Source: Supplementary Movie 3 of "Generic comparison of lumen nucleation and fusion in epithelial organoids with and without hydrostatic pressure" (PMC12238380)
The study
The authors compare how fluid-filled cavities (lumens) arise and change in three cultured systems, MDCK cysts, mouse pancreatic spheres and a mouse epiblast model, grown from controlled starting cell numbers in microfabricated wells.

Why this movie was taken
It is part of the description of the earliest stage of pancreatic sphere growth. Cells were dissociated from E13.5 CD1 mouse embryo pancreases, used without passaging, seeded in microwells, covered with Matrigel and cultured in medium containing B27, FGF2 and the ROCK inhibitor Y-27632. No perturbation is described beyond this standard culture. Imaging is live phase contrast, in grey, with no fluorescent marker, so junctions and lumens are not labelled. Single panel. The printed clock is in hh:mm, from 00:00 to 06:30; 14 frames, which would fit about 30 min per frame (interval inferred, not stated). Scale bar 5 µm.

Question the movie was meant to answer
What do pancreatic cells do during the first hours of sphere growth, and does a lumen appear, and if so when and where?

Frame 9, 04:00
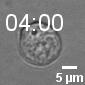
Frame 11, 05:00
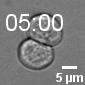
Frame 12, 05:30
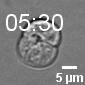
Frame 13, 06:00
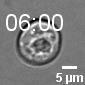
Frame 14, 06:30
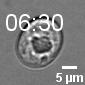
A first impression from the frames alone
A cavity-like compartment opens at the new contact within about 30 min of first visible contact. Seen: at 05:00 the two cells meet along a thin dark interface with no pocket. At 05:30 an irregular pocket about 3 µm across lies near the middle of that interface, and by 06:00–06:30 a bordered compartment of about 6 by 4.5 and then 7 by 5.5 µm occupies the centre. Established: in MDCK cysts, apical membrane is directed near the midbody between the first sisters. Inference: the pancreatic progenitor may keep apical machinery and ion transport ready to use, so that only a contact site is missing. Dissociated E13.5 cells came from a polarised epithelium and were not passaged, so memory of polarity is possible. This is a single example without markers.

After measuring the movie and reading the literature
New sister cells open a cavity within 30 minutes
In one filmed case, a freshly isolated mouse pancreas cell divides, and a pocket appears between its two daughters by the next half-hourly picture and grows into a central cavity; the paper already shows this case and plots the delay for many others.

What could not be tested comes first. There is no apical, junction or midbody marker, no passaged control and no picture between half-hours. The cause of the quick opening, including any memory of polarity, is therefore untested.

What is seen is one doublet. A single pancreatic progenitor sits almost unchanged for four and a half hours, then divides. At 05:00 two daughters share a thin dark interface with no resolved pocket. At 05:30 the line is interrupted near its middle by a pocket of about 3.7 by 2.7 µm, and the compartment then grows from 6 to 18 to 27 µm² as the doublet rounds up. The observation is confirmed. Its limits are that granules in the undivided cell have nearly the same area as the first pocket, that the interface is locally thicker near its middle at 05:00, and that focus changes in a single plane. Counted from cytokinesis, the delay is anything up to about an hour.

The compartment is very probably an intercellular lumen. It starts on the interface, lies between both cells and resembles the cavity of Movie 4, where two cells meet. But Movie 4 is slower: its neck widens from 3.3 to 11.3 µm over two hours before a lumen is clear at 02:30. At 01:30 the neck was already 7.7 µm, yet no clear lumen was seen half an hour later, so I withdraw a rule that broad contact suffices.

The source paper contains the finding. Figure 3d prints this doublet, and Figure 3e plots the delay for 32 divisions and 17 meetings. By eye, nine of 30 visible division points lie at 0.5 h, making this a common quick case. The other 21, and 16 of 17 meetings, are slower. This speaks against the reading that only a contact is missing. An apparent difference in medians, 1.5 against 2.4 h, is not robust, and the paper calls it not significant.

Related work offers mechanisms in other cells. MDCK cells gather podocalyxin at the first contact, and large apical vacuoles fuse there; ES cells place the apical site by adhesion without division. In MDCK Movies 1 and 2, podocalyxin is also seen inside cells first. These show that ready apical material is plausible and that embryonic memory is not required; they do not show either in pancreatic cells. A dark dot before division and vesicles in Movie 4 are unmarked leads.

As a discovery this scores low: real, ordinary, and already shown and measured by the authors.

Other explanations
1. Intracellular vacuole or nucleus (0.05). For: phase contrast only; a dark dot of about 1-1.5 µm in the single cell at 04:00-04:30. Against: the pocket starts on the interface, lies between the cells and reaches 7.0 x 5.4 µm.
2. Lumen already present at 05:00 but unresolved (0.15; changes timing, not identity). For: one plane, changing focus, local widening of the line near its middle. Against: an otherwise sharp continuous interface.
3. Trapped medium sealed as the doublet rounds up (0.1). For: notched at 05:00, round by 06:00. Against: area then grows from 6 to 27 µm² with a closed outline. A mixed origin is possible.
4. Prefabricated apical vacuole delivered to the contact (0.2; a form of the best explanation). For: the dot above (1 doublet) and vesicles beside the contact in Movie 4 before its lumen. Against: unmarked, and the dot cannot be followed through division.
5. Polarity memory from the embryo specifically (0.1). Untested; MDCK cells without that history also nucleate at two cells, so it is not required.

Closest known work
Nearest: PMC12238380, the source (opened). Same movie, same event, delay plotted. Left as new: only the unprinted 05:30 frame and its measured size.
PMC12807866 (opened, passages): pancreatic organoids; lumens form between the few founding cells or at division at the abscission point, citing the source. Same phenomenon; no minute-scale delay in the passages read.
PMC4822036 (opened, passages): MDCK, live podocalyxin internalised during the first division and gathered at the contact near the bridge. Same logic, other cells, with markers.
PMC13547361 (opened, passages): MDCK doublets, 1-2 µm apical vacuoles fuse at the contact to start the lumen. A mechanism for ready apical material; not pancreatic progenitors.
PMC9753465 (opened, passages): in mouse ES cells adhesion places the apical site with division blocked. Other cells; site, not speed.
PMC8460836 (opened, passages): lumen shape in MDCK, not timing.
PMC11609601, PMC4976216, PMC11269295: abstracts or openings only.

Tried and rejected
Automatic segmentation merged cell, clock and label, so its cell sizes were dropped; its dark areas in frames 12-14 (5.9, 14.9, 23.9 µm²) agree with a check.
'Sisters are faster than meeting cells': not robust on points read from Fig. 3e.
'A lumen opens within 30 min once the contact is broad', proposed in my first version: dropped. In Movie 4 the neck was 7.7 µm at 01:30, close to the 8.2 µm interface of this doublet, yet no clear lumen was seen at 02:00; and 16 of 17 meeting cases exceed 0.5 h from junction formation. The outer neck is only a proxy for contact width, and the same detector failed on the tilted interface of Movie 3 (its 0.3 µm minimum at frame 11 is an error).
Following the dark dot of 04:00-04:30 into the pocket: not possible across division.
Lumen shrinkage in Movie 4: focus and rotation make it unusable.

